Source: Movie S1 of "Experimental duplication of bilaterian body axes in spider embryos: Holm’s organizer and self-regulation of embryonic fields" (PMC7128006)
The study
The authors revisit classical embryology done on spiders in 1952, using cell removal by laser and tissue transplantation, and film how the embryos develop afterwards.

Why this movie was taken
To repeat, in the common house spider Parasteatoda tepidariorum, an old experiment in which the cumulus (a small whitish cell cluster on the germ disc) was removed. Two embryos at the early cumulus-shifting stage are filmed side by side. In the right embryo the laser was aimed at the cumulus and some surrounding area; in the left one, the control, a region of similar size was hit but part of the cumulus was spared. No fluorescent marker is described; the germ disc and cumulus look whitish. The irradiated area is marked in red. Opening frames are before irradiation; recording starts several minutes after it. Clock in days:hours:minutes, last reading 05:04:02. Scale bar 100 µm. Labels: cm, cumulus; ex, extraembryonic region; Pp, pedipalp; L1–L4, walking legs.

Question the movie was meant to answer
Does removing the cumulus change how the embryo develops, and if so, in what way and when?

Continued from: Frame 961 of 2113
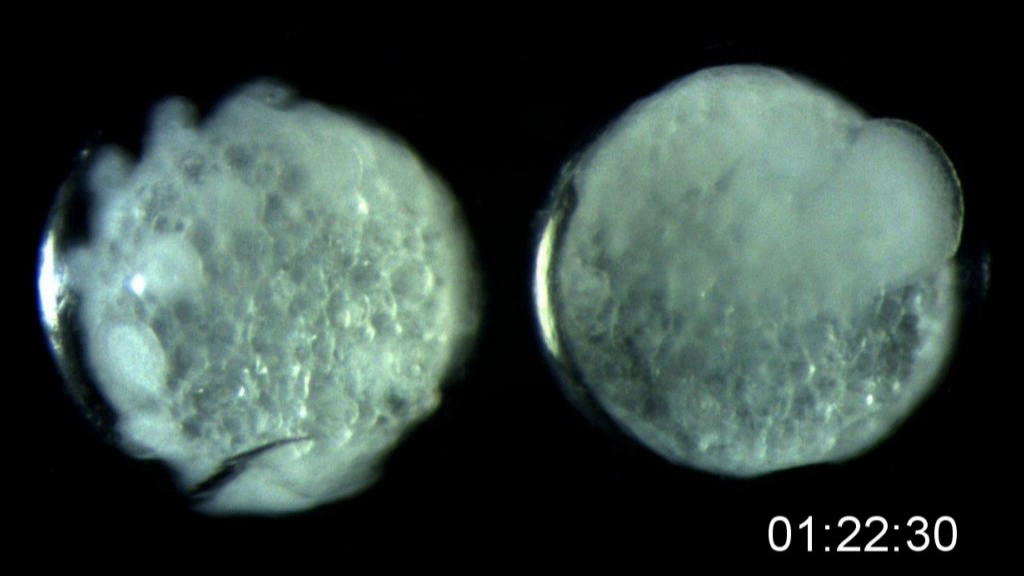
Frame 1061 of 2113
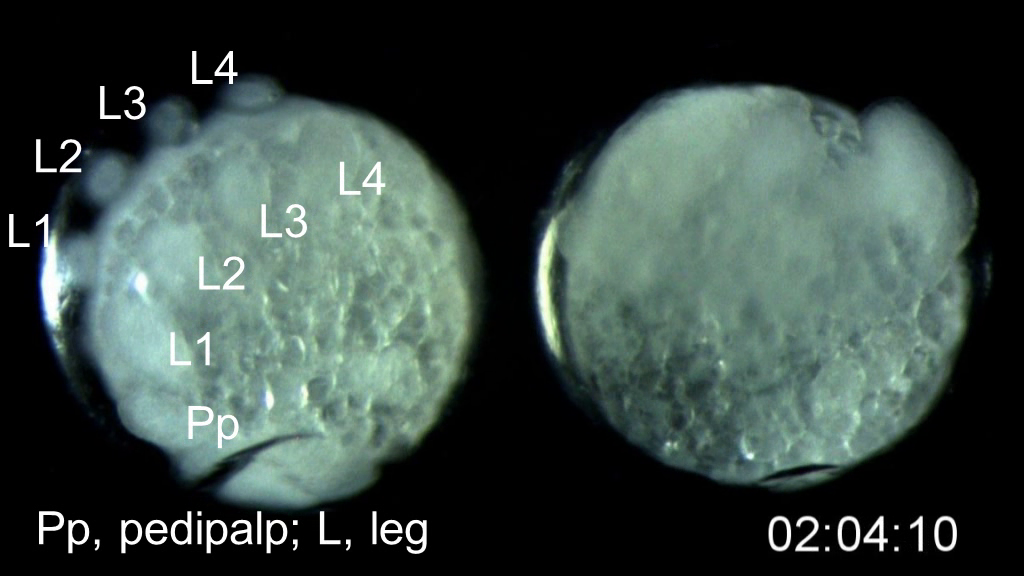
The control has formed the paired, segmental appendages of a spider with a dorsal-ventral axis. The authors label L1–L4 along the egg's edge and a second series, pedipalp through L4, on the near face, presumably the opposite body side. The two pale bodies I could not identify are therefore L2 and L1 buds, not debris. The edge buds stand out as rounder tips, while near-side L1 broadens against the pedipalp, probably through continued growth. My earlier reading of all the tissue between buds as dorsal was too firm: the ground between the two rows may be ventral, with dorsal tissue beyond the near row.

The right embryo still makes no visible limb pairs, and its sheet now separates from the posterior lobe. A small gap appears in the cleft by about 50 h and widens quickly by 52 h into yolk-textured tissue, while granular tissue also invades the lobe's opposite flank. Thinning or contraction of the sheet could cause this. Exposure on both flanks argues further against one dorsal opening, without excluding a weak axis.

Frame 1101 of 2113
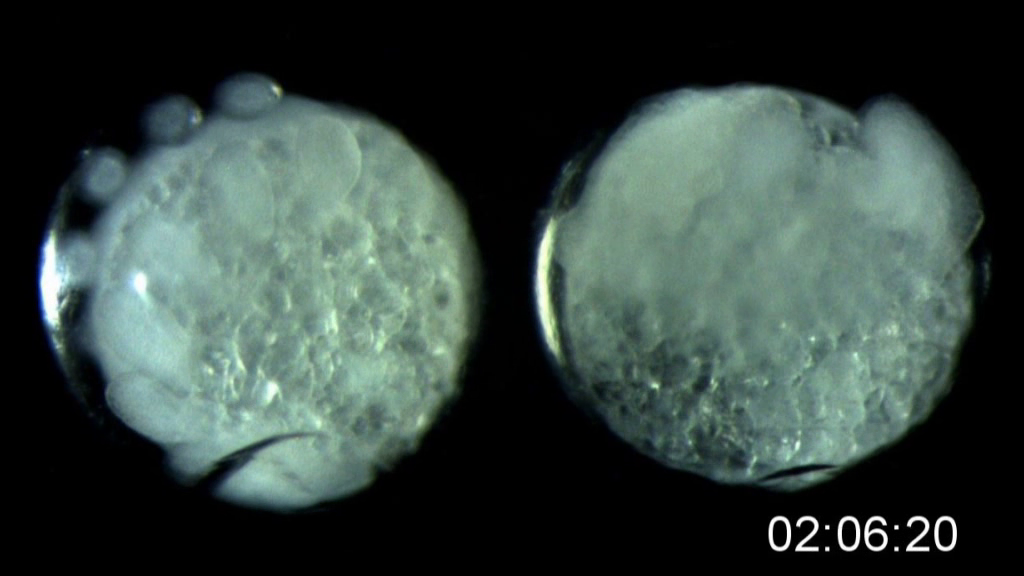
The control's appendages keep separating from the body wall, and the buds on the near side become easier to read. L4 and L3 now have smooth, rounded margins above the yolk-textured tissue, and the pedipalp gains its own curved outline next to L1. The buds along the egg's edge change little beyond slightly crisper tips. Cells are probably still growing and rearranging to raise each bud, although a small shift in focus could sharpen these margins too. The thin dorsal tissue beyond the near row has a restless texture, but its bright outlines change without a consistent direction, so they do not show net spreading.

The right embryo still makes no visible limb pairs. The gap between its sheet and posterior lobe persists and extends only slightly, so the rapid opening seen earlier has slowed. Faint irregular creases in the sheet could mean it is contracting or buckling; they are not serial and do not look like segments. The comparison therefore stands, with no new evidence of a dorsal-ventral axis on the right.

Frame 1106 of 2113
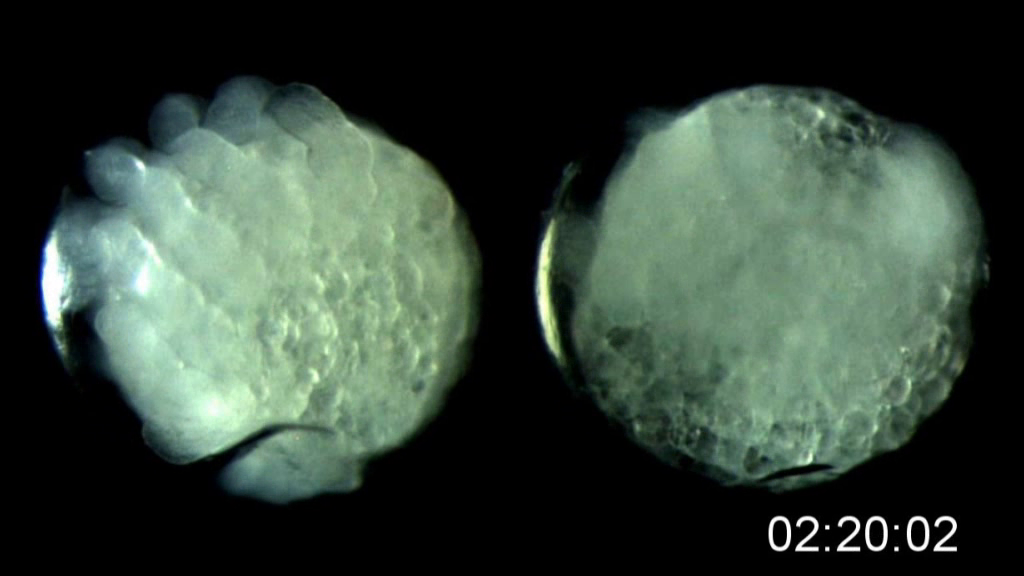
The clock jumps from 54:20 to 68:02, so these changes accumulated over nearly 14 unrecorded hours; their order and speed cannot be read.

The control has lengthened its appendages and built up its body wall. Both rows of buds have become larger, closely packed, overlapping lobes, with near-side limbs now reaching toward those along the egg's edge. Limb cells have probably proliferated and rearranged along each axis. Smooth tissue now covers much of the coarse ground beside the near row, as expected if the flank expands over yolk, although a turn of the embryo could contribute.

The right embryo has gained two translucent, rounded outgrowths that stand off the yolk-filled body on the side away from the posterior lobe, where the margin was smooth before the jump. They look like limb buds in profile, later than the control's, though their segments cannot be identified edge-on. Its gap has become a broad yolk-textured patch, while the posterior lobe is blunter and less sharply set off. On the opposite side the smooth sheet covers more of the granular tissue, weakening my idea of steady contraction toward the lobe; spreading or tilting is possible. No paired, bilateral body plan is evident without the cumulus.

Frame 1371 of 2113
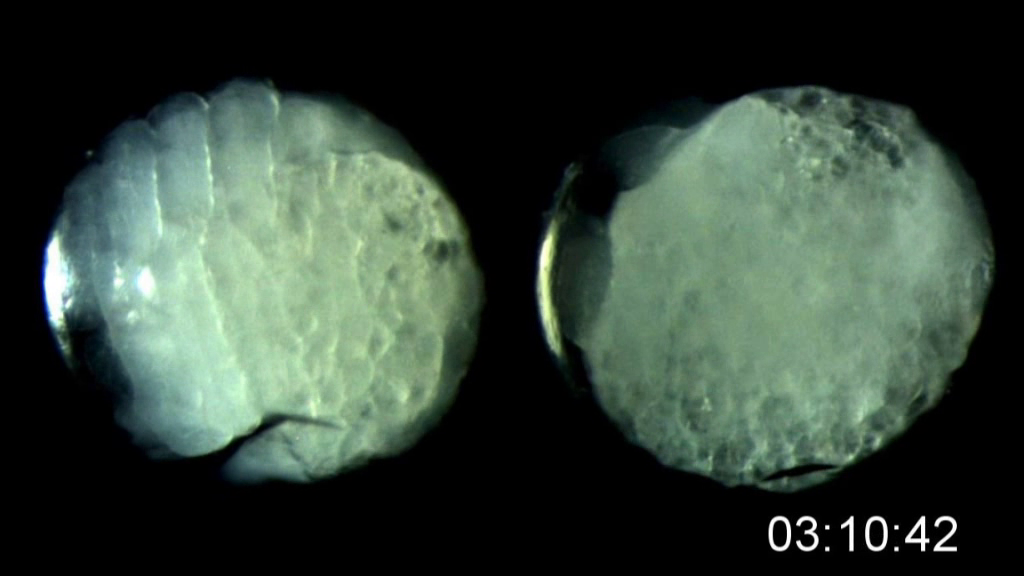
The control is moving from separate limb buds to a compact body with orderly limbs. Between 68 and 77 hours its limbs change little in arrangement. By 82:42 they lie side by side as long, parallel columns with straight seams, the last steps being the quickest. The dense block at one end of the row also gains a sharp, straight border. Limb growth probably continues, but much of the late realignment could be the embryo turning or its halves shifting around the yolk, as in inversion, when the germ band splits ventrally into left and right halves, known in this species (PMC7128004). Beside the near limbs, smooth tissue gradually replaces coarse, yolk-textured ground, consistent with the flank spreading dorsally.

The right embryo's marginal outgrowths keep growing. The two translucent, round-tipped buds lengthen into spindle-shaped lobes, and by 82:42 fainter outlines lie behind them, so more than one limb is probably stacked along the line of sight. Their number and pairing cannot be read edge-on. The smooth sheet softens the granular zone along the far margin, favouring spreading or thickening over contraction, while the yolk-textured patch by the posterior lobe persists and the lobe blends further into the outline.

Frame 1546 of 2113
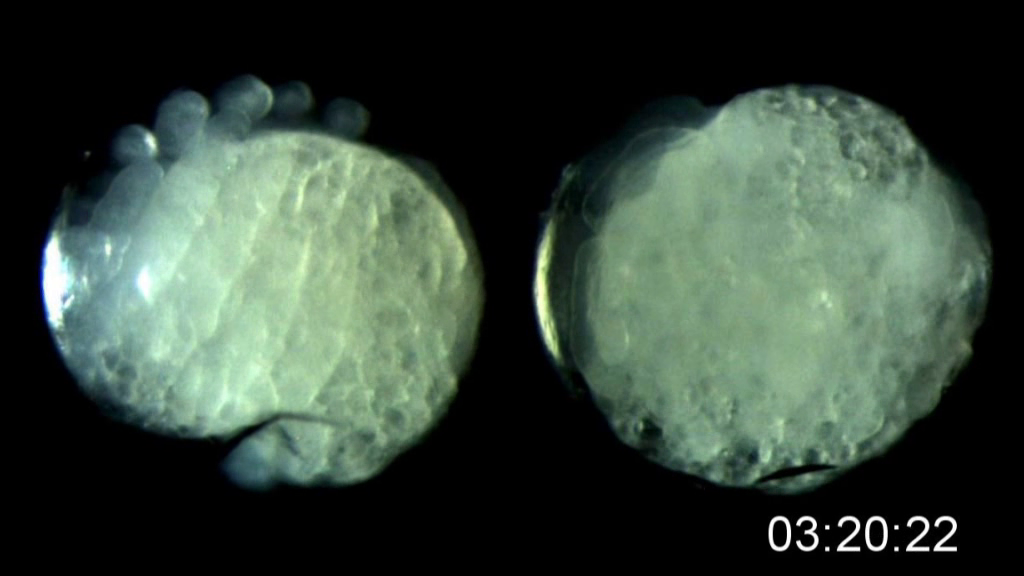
The control is rearranging its body around the yolk, and its flank now shows segmental bands. From about 84 h the border of the dense block proves to be one of several parallel seams, so I correct my view of it as a single block: it was probably part of this segmented body wall. The bands shift toward the limb side and swing from about 8° on one slant to about 18° on the other, mostly between 86 and 90 h. Meanwhile limb tips separate into a row of round knobs beyond the body, and granular yolk-filled tissue comes into view where the block had been. The coordinated movement favours turning of the embryo, perhaps combined with inversion and spreading of the flank, over limb growth alone. The limbs probably look short because they are now seen obliquely.

The right embryo's marginal lobes lengthen along the body and gain nested, smooth outlines, as expected of several limbs overlapping in profile. They extend along a growing stretch of the edge, but no seams or segmental bands show on the near face. Its surface becomes slightly more granular while the yolk-textured patch persists. Limb outgrowth is thus probably under way without visible bilateral order.

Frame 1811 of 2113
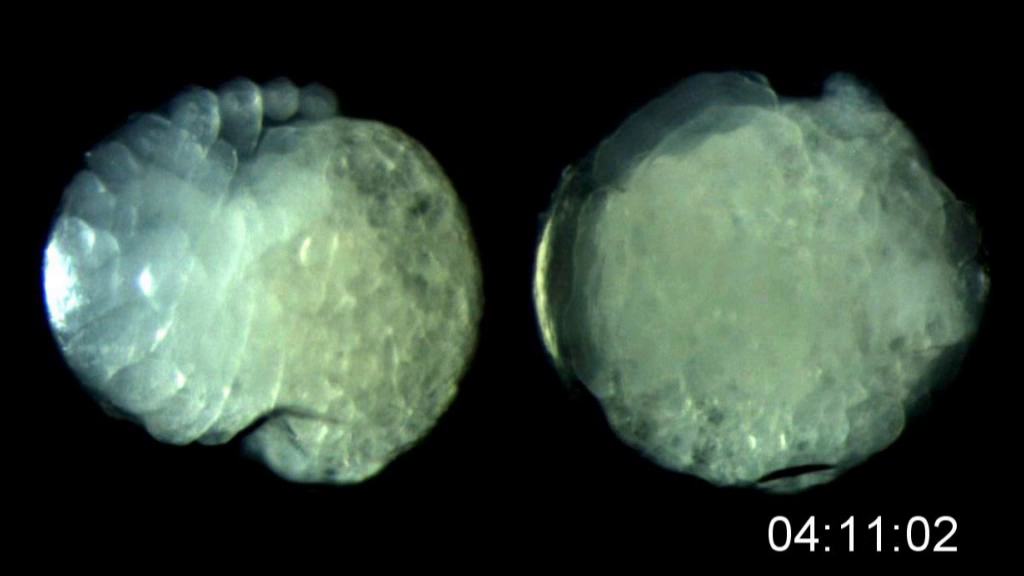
The control is separating a limb-bearing front from a yolk-filled rear, probably the future prosoma and opisthosoma. From about 92 to 97 h its flank bands crowd toward the limbs, and a notch deepens behind the limb row. By 100 h a sharp border divides pale, banded tissue from coarse yolk. Body-wall cells are probably condensing while yolk is left mainly in the rear, although continued turning contributes to the view. Limb lobes then become more distinct around the front, overlapping as longer columns by 107 h, and smooth tissue extends from the notch over the rear, consistent with the flank enclosing yolk.

The right embryo's translucent margin thickens into long, nested lobes, one ending in a rounded tip. Smaller rounded lobes also stand along another flank from about 95 h and on the edge by the former yolk patch by about 105 h. These are probably limbs in profile, spread around much of the visible margin, but overlap hides their number and pairing. The yolk-textured patch is largely covered by smooth tissue after about 97 h, though turning could also carry it away, and a pale knob rises at the edge. No waist appears. The persistent difference is therefore in body layout, not in tissue activity or outgrowth.

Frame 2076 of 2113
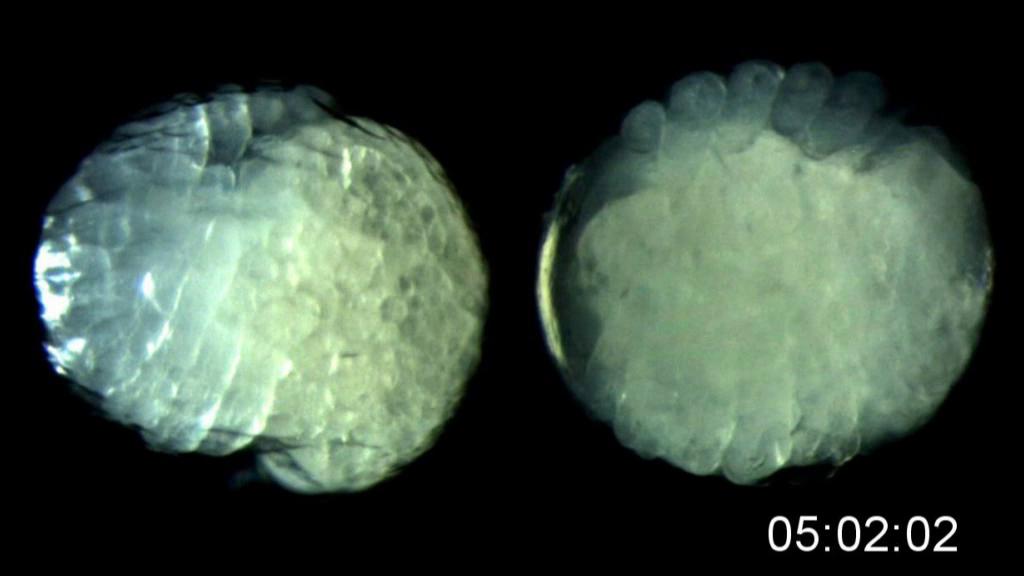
The right embryo's marginal lobes now resolve as serial limbs. A pale knob travels along its edge until about 115 h while the lobes shift the same way, suggesting that the embryo turns. The lobed margin splits into several overlapping outlines by about 111 to 114 h, shows separate columns with seams by 117 h and becomes a row of rounded tips between 118 and 122 h; a second row is clear on the opposite edge from about 119 h. This speed favours existing limbs rotating into view over new growth alone. Segmental and limb programmes therefore ran without an evident cumulus. The yolk-filled face between the rows bears no limbs, as in a late bilateral axis, though the edges of a radial ring are not excluded. Other work allows either: cumulus removal is reported to leave embryos without a dorsal-ventral axis (PMC7128004), yet *Ets4*-depleted embryos, whose cumulus disperses, can re-establish one late (PMC5574703).

The control keeps its limb-bearing front, waist and yolk-filled rear, while its flank bands lengthen modestly. Fine wrinkles spread over its surface after about 117 h, probably as an enclosing membrane loosens or buckles.

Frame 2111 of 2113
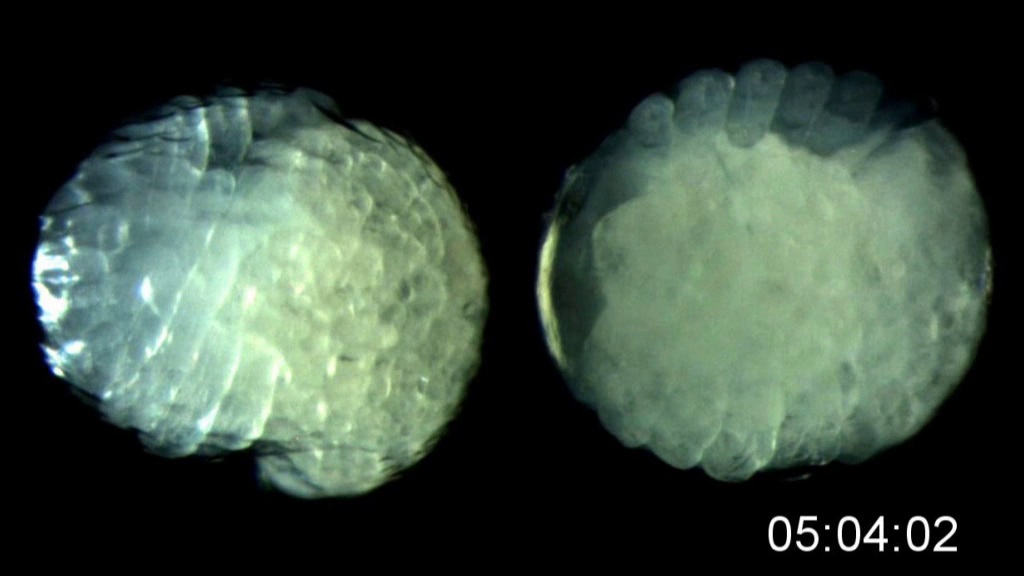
The right embryo's limb programme has produced separate, serial legs, although nothing here settles how they are arranged around the body. The row along one edge now shows five outlined lobes, the middle ones lengthening from rounded tips into short columns. Five would fit pedipalp plus L1–L4, but none is labelled. The opposite row shifts the other way, and granular tissue gradually comes into view beside it, so slow turning explains most of this two-hour change better than growth.

The control keeps its limbs, flank bands and waist, with only small changes in surface texture over the yolk.

The movie therefore answers the question in part. After its cumulus was targeted, the right embryo missed the dorsal opening the control began at about 9–10 h and never showed the control's body layout, yet still made limbs. The cumulus appears necessary for timely dorsal-ventral asymmetry, not for segmental limb formation. Whether the two rows reflect a late bilateral axis or a radial arrangement needs other views or markers.

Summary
The spider germ disc begins nearly radial. In earlier work, the migrating cumulus carries Dpp toward its rim, directing overlying epithelium to dorsal, extraembryonic fate. Laser wounds closed within hours in both embryos. In the control, spared cumulus cells left the damaged patch within about an hour and reached the rim by 8 h. Extraembryonic tissue was labelled there from 8:50, the disc edge broke up at about 10–11:30, and the disc became a germ band with a caudal lobe by 18:20. Serial bulges appeared from 38 h and labelled limb buds by 42 h. By 100 h a limb-bearing front was set off from a yolk-filled rear, with turning contributing to the changing view.

In the right embryo, no cumulus visibly migrated. Its disc stayed rounded, with concentric arcs at 17–21 h. A dense posterior mass gathered at about 22–25 h, became a sharply bordered lobe by 26 h and later bulged outward; yolk-textured tissue was exposed on both its flanks by 52 h. Limb-like outgrowths were absent at 54 h and present at 68 h, after a recording gap. They lengthened and overlapped along the margin, then resolved into rows of limbs at about 117–122 h as the embryo turned.

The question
Partly answered. Targeting the cumulus changed development early. By frame 251 only the control had a migrating cumulus. By frames 356–436 (about 13–17.5 h) only the control had opened dorsally, and by frame 506 only it had a caudal lobe. Frame 1061 shows its paired appendages; the right embryo shows none until the outgrowths of frame 1106. The similarly wounded control argues against injury alone as the cause.

Frames 1106–2111 limit the claim, because the right embryo does make limbs, later than the control and finally in rows on opposite edges. The defect is therefore clear in timely dorsal-ventral asymmetry, but not in the ability to form limbs. Cumulus removal is reported elsewhere to leave embryos without a dorsal-ventral axis (PMC7128004), which fits the early difference; one view here cannot separate lasting radial organisation from late bilaterality. There is one embryo per condition, and complete cumulus loss was not verified.

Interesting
1. A partial cumulus regrouped, migrated and was followed by dorsal opening. Signal strength may be buffered against cell loss. Migration is clear; buffering is a guess. Ablate graded fractions, then measure phosphorylated Smad and the opened area.

2. The right embryo formed a posterior lobe without an early dorsal opening. Posterior outgrowth may be partly independent of cumulus-driven dorsal patterning; *Ets4*-depleted embryos, whose cumulus disperses, also extend a posterior tube while radial (PMC5574703). I am fairly confident of the lobe but less so of its identity, since tilting affects the view. Stain for the posterior marker *caudal* and film from several sides.

3. The right embryo's limbs, late but serial, with at least five lobes along one edge, show that segmental limb programmes can run without an evident cumulus. The rows could be parts of a radial arrangement, or a late axis arising by self-regulation or from surviving cumulus cells; some *Ets4*-depleted embryos re-establish a dorsal-ventral axis after the tube folds back onto the yolk (PMC5574703). The limbs are clear, their arrangement unresolved. Reconstruct embryos in 3D, stain for ventral *short gastrulation* and phosphorylated Smad over time, and label the cumulus to confirm its removal.

